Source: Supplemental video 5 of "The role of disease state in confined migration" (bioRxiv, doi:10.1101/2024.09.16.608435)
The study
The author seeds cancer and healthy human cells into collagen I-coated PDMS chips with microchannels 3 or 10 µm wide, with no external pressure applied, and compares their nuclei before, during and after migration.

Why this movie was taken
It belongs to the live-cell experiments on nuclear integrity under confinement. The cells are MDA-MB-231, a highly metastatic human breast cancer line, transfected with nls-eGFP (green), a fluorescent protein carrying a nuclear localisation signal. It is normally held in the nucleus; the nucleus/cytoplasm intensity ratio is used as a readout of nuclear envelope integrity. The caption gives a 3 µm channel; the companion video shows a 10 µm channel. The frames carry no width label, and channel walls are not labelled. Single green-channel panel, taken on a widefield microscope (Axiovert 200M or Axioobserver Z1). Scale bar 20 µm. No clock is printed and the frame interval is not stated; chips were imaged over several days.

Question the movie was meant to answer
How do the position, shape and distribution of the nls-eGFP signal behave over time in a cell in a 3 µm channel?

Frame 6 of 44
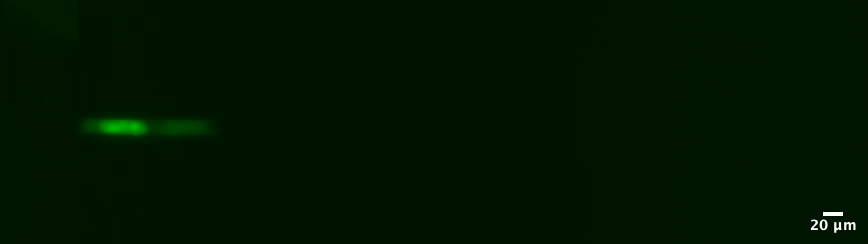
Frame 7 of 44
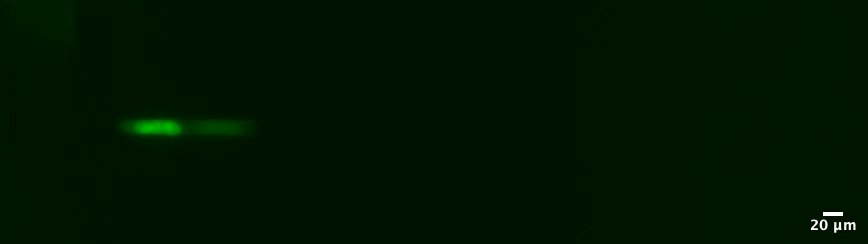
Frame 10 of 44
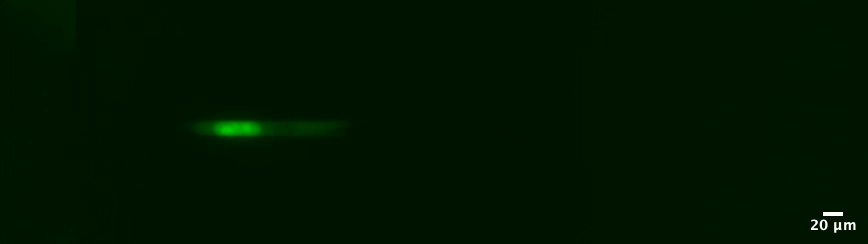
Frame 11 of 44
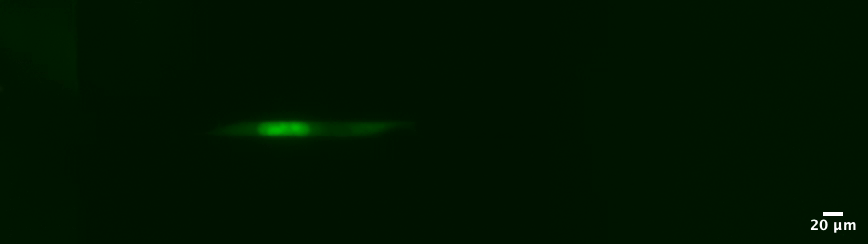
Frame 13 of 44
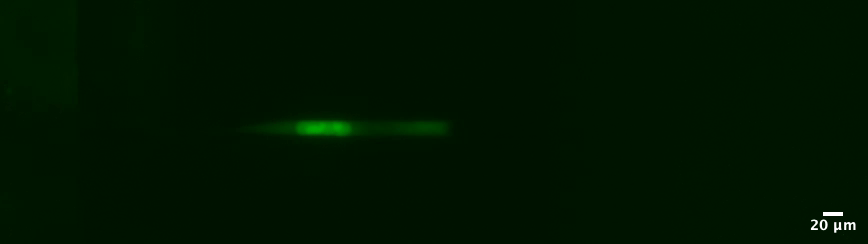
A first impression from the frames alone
Nucleus stretches mainly when the rear is held, not whenever the front extends. Seen: when the front alone extended and the tail stayed short (to frame 10, cell about 53 µm), the nucleus stayed about 15 µm long. It lengthened to about 17.5-18 µm when the trailing part became long and tapered (frames 11-14 and 26-36). It shortened by 13% and 7% when the rear collapsed (16, 37), with its total reporter signal unchanged. Inference: the nucleus acts as a strain gauge in series between two anchors, loaded only when both ends are held. This is more specific than the reported correlation with total cell length and makes a testable prediction about rear adhesions.

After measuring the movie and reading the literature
Squeezed nucleus shortens when the cell's tail collapses
In one cancer cell crawling through a very narrow channel, the nucleus lengthened during both periods when the cell's tail was stretched out and shortened at both tail collapses, but whether the tail itself causes this was not tested.

What could not be tested comes first. The claim that the nucleus is loaded only when the rear is held needs tail cutting, an adhesion or force readout, and more cells. None exists here. Two tests that could be run went against exclusive control by the tail.

What is seen is sound, in one cell. With a short tail (frames 6-10) the nucleus is about 44.5 px long. In 2 of 2 long-tail periods it lengthens, to 52.8 px by frame 14 and 54.2 px by frame 36. At 2 of 2 rear collapses it shortens in the next distinct frame, to 46.5 and 50.4 px. Brightness rises as length falls, nuclear signal is nearly unchanged, texture stretches similarly and width is steady, so focus or threshold error is unlikely. The printed scale bar appears about threefold wrong; channel length suggests about 0.32 um per pixel, a nucleus of roughly 14-17 um.

Does the tail matter more than the front? In two episodes (frames 9-10, 23-24) the front was long, the tail short and the nucleus little stretched. At a sensitive cell-edge threshold, frames 6-36 give partial correlations of 0.74 for tail and 0.03 for front. With stricter edges the front contributes 0.5-0.7 and total length predicts best. Without the two collapses, step changes do not separate them (0.31, 0.28). When the tail jumped at frame 26 the nucleus barely changed; at 30-31 it shortened with a steady tail; at 37-39 it lengthened with a shorter one.

After the second collapse the nucleus was 50-52 px with a short tail. How much stretch remained depends on the measure: texture gives 2-9% above frame 16, gradient 8-12%. The front was then entering the exit, so this is an imperfect counterexample.

I favour delayed coupling of the nucleus to whole-cell elongation, partly released when the rear lets go. Release of tension and compression by the retracting rear cannot be told apart.

Three other movies could not test it. Fig. 7 and Fig. 1 give pooled values, and the text read has no nuclear-length time course; Figs. 2-6, 8 and S1-S4 were unopened. The nearest paper opened, PMC8730821, already ties nuclear shape to nearby cell-boundary motion and history; PMC6627020 names rear detachment as untested. Older fibroblast papers that may anticipate this could not be opened. What is left is one in-channel example with two release events.

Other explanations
1. Strict strain gauge needing both ends held (first reader). For: 2 of 2 collapses; 2 front-only episodes with little stretch; tail beats front at threshold 3. Against: threshold dependence, lag, re-lengthening 37->39 with a short tail, 30->31 shortening with a steady tail. No direct test. About 20%.
2. Nucleus follows total cell length only. For: best predictor at higher thresholds, 0.87-0.91. Against: frames 9, 10, 23, 24 (cell 165-169 px, nucleus 44-48) and 37-40 (cell 142-157 along the channel, nucleus 50-52; exit part not counted). Overlaps the best explanation.
3. Rear contraction compresses or pushes the nucleus at collapse, rather than tension release. For: shortening coincides with rear retraction; published pushing in MDA-MB-231 (PMC11338266) and boundary-retraction compression (PMC8730821). Nothing here separates it. About 25%, not exclusive.
4. Slow trend (softening, cell cycle, channel width). For: rising short-tail baseline. Against as sole cause: two abrupt shortenings; tail given frame number 0.80.
5. Imaging artefact. Against: reciprocal brightness, texture stretch, steady width. Under 5%.

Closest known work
PMC8730821 (opened by keyword) is nearest: nuclei shaped by viscous stress from nearby moving cell boundaries, history-dependent, compressed by a retracting boundary. Same: nuclear length follows cell-end motion and history. Differs: no channel tail-collapse time course in the passages read; it argues against stored elastic energy. Left as new: one in-channel example of signal-conserving shortening at two rear collapses.
PMC6627020 (opened by keyword): HT1080 nuclear recoil with rear release after pores; states dependence on rear-end detachment remains to be tested. Differs: pore passage, not a uniform channel.
PMC11338266 (opened by keyword): MDA-MB-231 nuclei elongated by front pulling or shortened by rear pushing. No tail-length test in passages read.
PMC6563141 (opened by keyword): nuclear shape by PDMS channel width, population data.
PMC12675006 (opened by keyword): MDA-MB-231 in hydrogel channels; no tail passage found.
Unopened leads: Alam 2015 (seen as a reference; its listed id opened an unrelated paper), Wu 2014 (from memory; a check unavailable), Tocco 2018 (a check unavailable). These could already hold the trailing-edge result in fibroblasts.

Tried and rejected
Defocus, saturation, bleaching as cause of the length change: rejected. Fixed-brightness length: keeps the tail correlation (0.87) but is biased by fading and shows a smaller late residual. Exclusive tail control: not upheld when the edge threshold is raised or in step changes without the collapses. Circular-shift null over 6-42: observed 0.64, largest shifted 0.57, weak support only. Replication in videos 3, 4, 6: not possible. Printed scale bar: inconsistent with channel length.

